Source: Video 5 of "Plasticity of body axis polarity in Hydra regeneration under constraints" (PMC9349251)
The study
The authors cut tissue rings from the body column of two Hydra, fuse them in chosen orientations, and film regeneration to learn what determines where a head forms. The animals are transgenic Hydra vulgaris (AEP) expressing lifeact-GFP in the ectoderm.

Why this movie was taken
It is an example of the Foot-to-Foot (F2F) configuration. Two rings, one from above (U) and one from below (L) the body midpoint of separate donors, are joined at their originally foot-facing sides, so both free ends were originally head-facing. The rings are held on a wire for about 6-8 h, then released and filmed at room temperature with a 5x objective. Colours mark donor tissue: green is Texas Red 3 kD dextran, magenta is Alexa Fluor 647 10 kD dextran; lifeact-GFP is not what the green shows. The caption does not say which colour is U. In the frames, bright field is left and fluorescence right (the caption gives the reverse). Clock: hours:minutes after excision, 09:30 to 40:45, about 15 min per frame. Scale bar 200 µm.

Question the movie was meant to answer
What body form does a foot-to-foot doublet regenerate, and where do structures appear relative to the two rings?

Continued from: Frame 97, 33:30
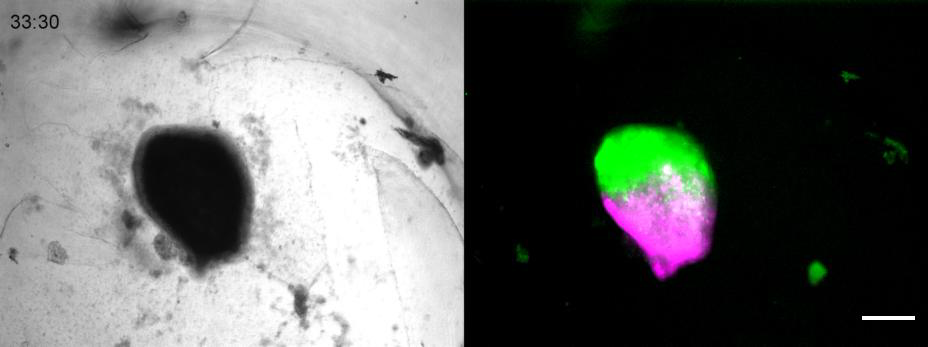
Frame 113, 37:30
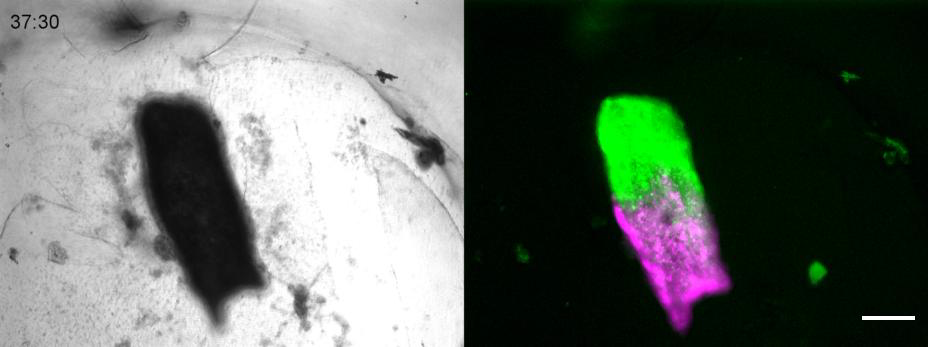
The doublet is now probably building a head at its Alexa 647 end, with the earlier nub most likely an early tentacle. The nub grows into a tapered projection roughly 0.1-0.15 mm long. It survives a stretch to about 0.8 mm at 34:15, a strong contraction into a squat body at 36:45, and re-extension to almost 0.9 mm, including the nub, by 37:30. It sits to one side of the end, which favours a tentacle over a central mouth cone or foot. A second, shorter point shows on the opposite side at 34:15 and again from 35:30, is lost in the 36:45 contraction and is sharp at 37:30, so it is only a possible second tentacle.

These large reversals along one axis fit muscle-process contraction in a body becoming tube-like. The Texas Red end stays blunt, with no clear head or foot.

The Alexa 647 face stays mottled both short and long, so stretch alone cannot explain it; uneven label retention, or cells rearranging between layers, might.

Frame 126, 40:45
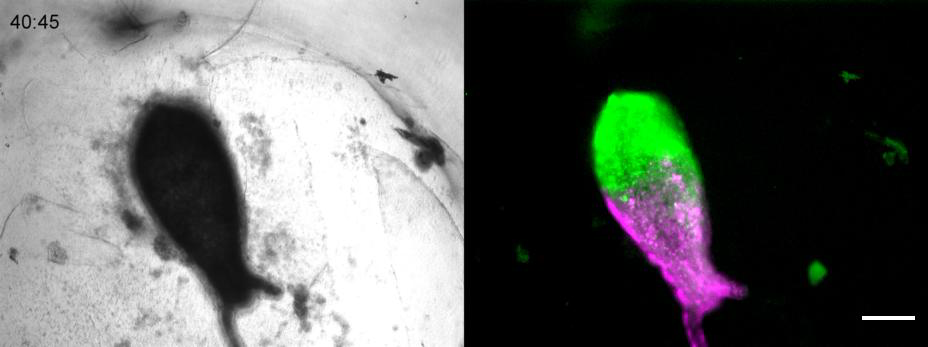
The doublet has now almost certainly regenerated a head at its Alexa 647 end. By 40:45 the earlier nub is a slender tentacle leaving the field, and the second point is a finger-like projection about 0.15 mm long, beyond a narrowed neck. A blunt dome bulges between their bases, where a mouth cone would lie, but no mouth is resolved. The dome and both projections carry Alexa 647 signal, so this ring builds the head on its originally head-facing side, keeping its polarity. The published description of this movie reports one head, on the U side, so the Alexa 647 ring is most likely the U ring.

Powerful muscle-process contractions act along a single axis: the body shrinks to a squat form at 37:45-38:00, stretches to at least 1.1 mm by 38:45-39:00, and at 39:15 shortens by about a quarter or more between the bright-field and fluorescence exposures. Such speed is muscular. The Texas Red end shifts less than the head end, as if held by adhesion, and remains smooth and tentacle-free. One shared axis with reversed polarity in the Texas Red ring is plausible, but no foot is visible to confirm it.

The donor seam persists. The Alexa 647 mottling disappears at 37:45-38:00 and later returns, so tissue thickness or view probably contributes, weakening the earlier case for cell rearrangement.

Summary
The doublet closes two tissue rings with opposing polarities into one epithelial shell, and by the end behaves as a single body axis. At 09:30 it is a smooth spheroid with Texas Red and Alexa 647 tissue at opposite poles. It sheds mostly dye-poor material from about 11:45 to 15:15, probably dead cells or lumen contents. Until about 25:30 it rolls, travels and repeatedly stretches, bends and rounds up within 15-30 minutes, reaching about 0.67 mm at 16:15 and losing it by 16:30, too reversibly for growth and as expected of epithelial muscle processes. From about 25:45 it abruptly stays in place and shortens and stretches along the line between donor poles. A lasting nub appears at the Alexa 647 pole by 32:15, persists through strong contractions, and becomes a slender tentacle by 40:45, with a shorter projection beside it. This end is almost certainly a head, probably with a local Wnt-based organizer, as known from intact Hydra. The seam persists throughout, so patterning occurs without wholesale mixing of the rings.

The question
The F2F doublet regenerates one elongated body with one visible head, at the free, originally head-facing end of the Alexa 647 ring (32:15-40:45, clearest at 40:45). That ring therefore keeps its polarity. The published description of this movie reports normal morphology with a single head on the U side, so the Alexa 647 ring is most likely U: the head formed where head-facing polarity and origin nearest the old head coincide. No tentacles form at the Texas Red end, also originally head-facing, or at the seam, and no foot appears at the seam, where both foot-facing sides met. Normal morphology would require the Texas Red ring to reverse polarity and make a foot at its free end; no foot is identifiable by 40:45, so the frames alone do not show this. The outcome is not fixed by the configuration: in the paper's Movie 6 another F2F doublet grows heads at both ends. One movie cannot show that inherited position decided the winner.

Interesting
1. The head is late. The first lasting nub appears at 32:15, whereas small lasting projections are visible from about 16:30 to 18:30 in the oriented doublet of Movie 3, and one end of the two-headed F2F doublet of Movie 6 has distinct projections by 20:30. Competition between the two head-facing ends could delay an organizer, but Movie 6 shows that F2F geometry alone need not, and small size or wound damage could also slow it. I am confident of the times and unsure of the cause. Comparing head timing across many one-headed and two-headed F2F doublets with a Wnt3 reporter could test this.

2. Travel and rolling nearly stop at 25:45, more than six hours before the nub, and the Texas Red pole shifts less than the head end during late contractions. It may be adhering through early basal disc cells, which secrete glue (PMC5080974); in Hydra spheroids the foot pole appears to be specified faster than the mouth organizer (PMC8664257). That would support early polarity reversal in this ring. Snagging in debris could look the same, and unlike the foot of Movie 3 this end never narrows. Confidence in the stop is high, in the cause low. Peroxidase staining for basal disc cells and a gentle flow test would distinguish these.

3. The projections appear unequally: one is distinct at 32:15, while the other is only intermittent at 34:15-37:30 and still short at 40:45. Uneven head-forming potential around the ring could stagger tentacle formation, though viewing angle could hide others. Confidence is moderate. Multi-angle imaging with a tentacle marker, compared with single-ring controls, would test this.

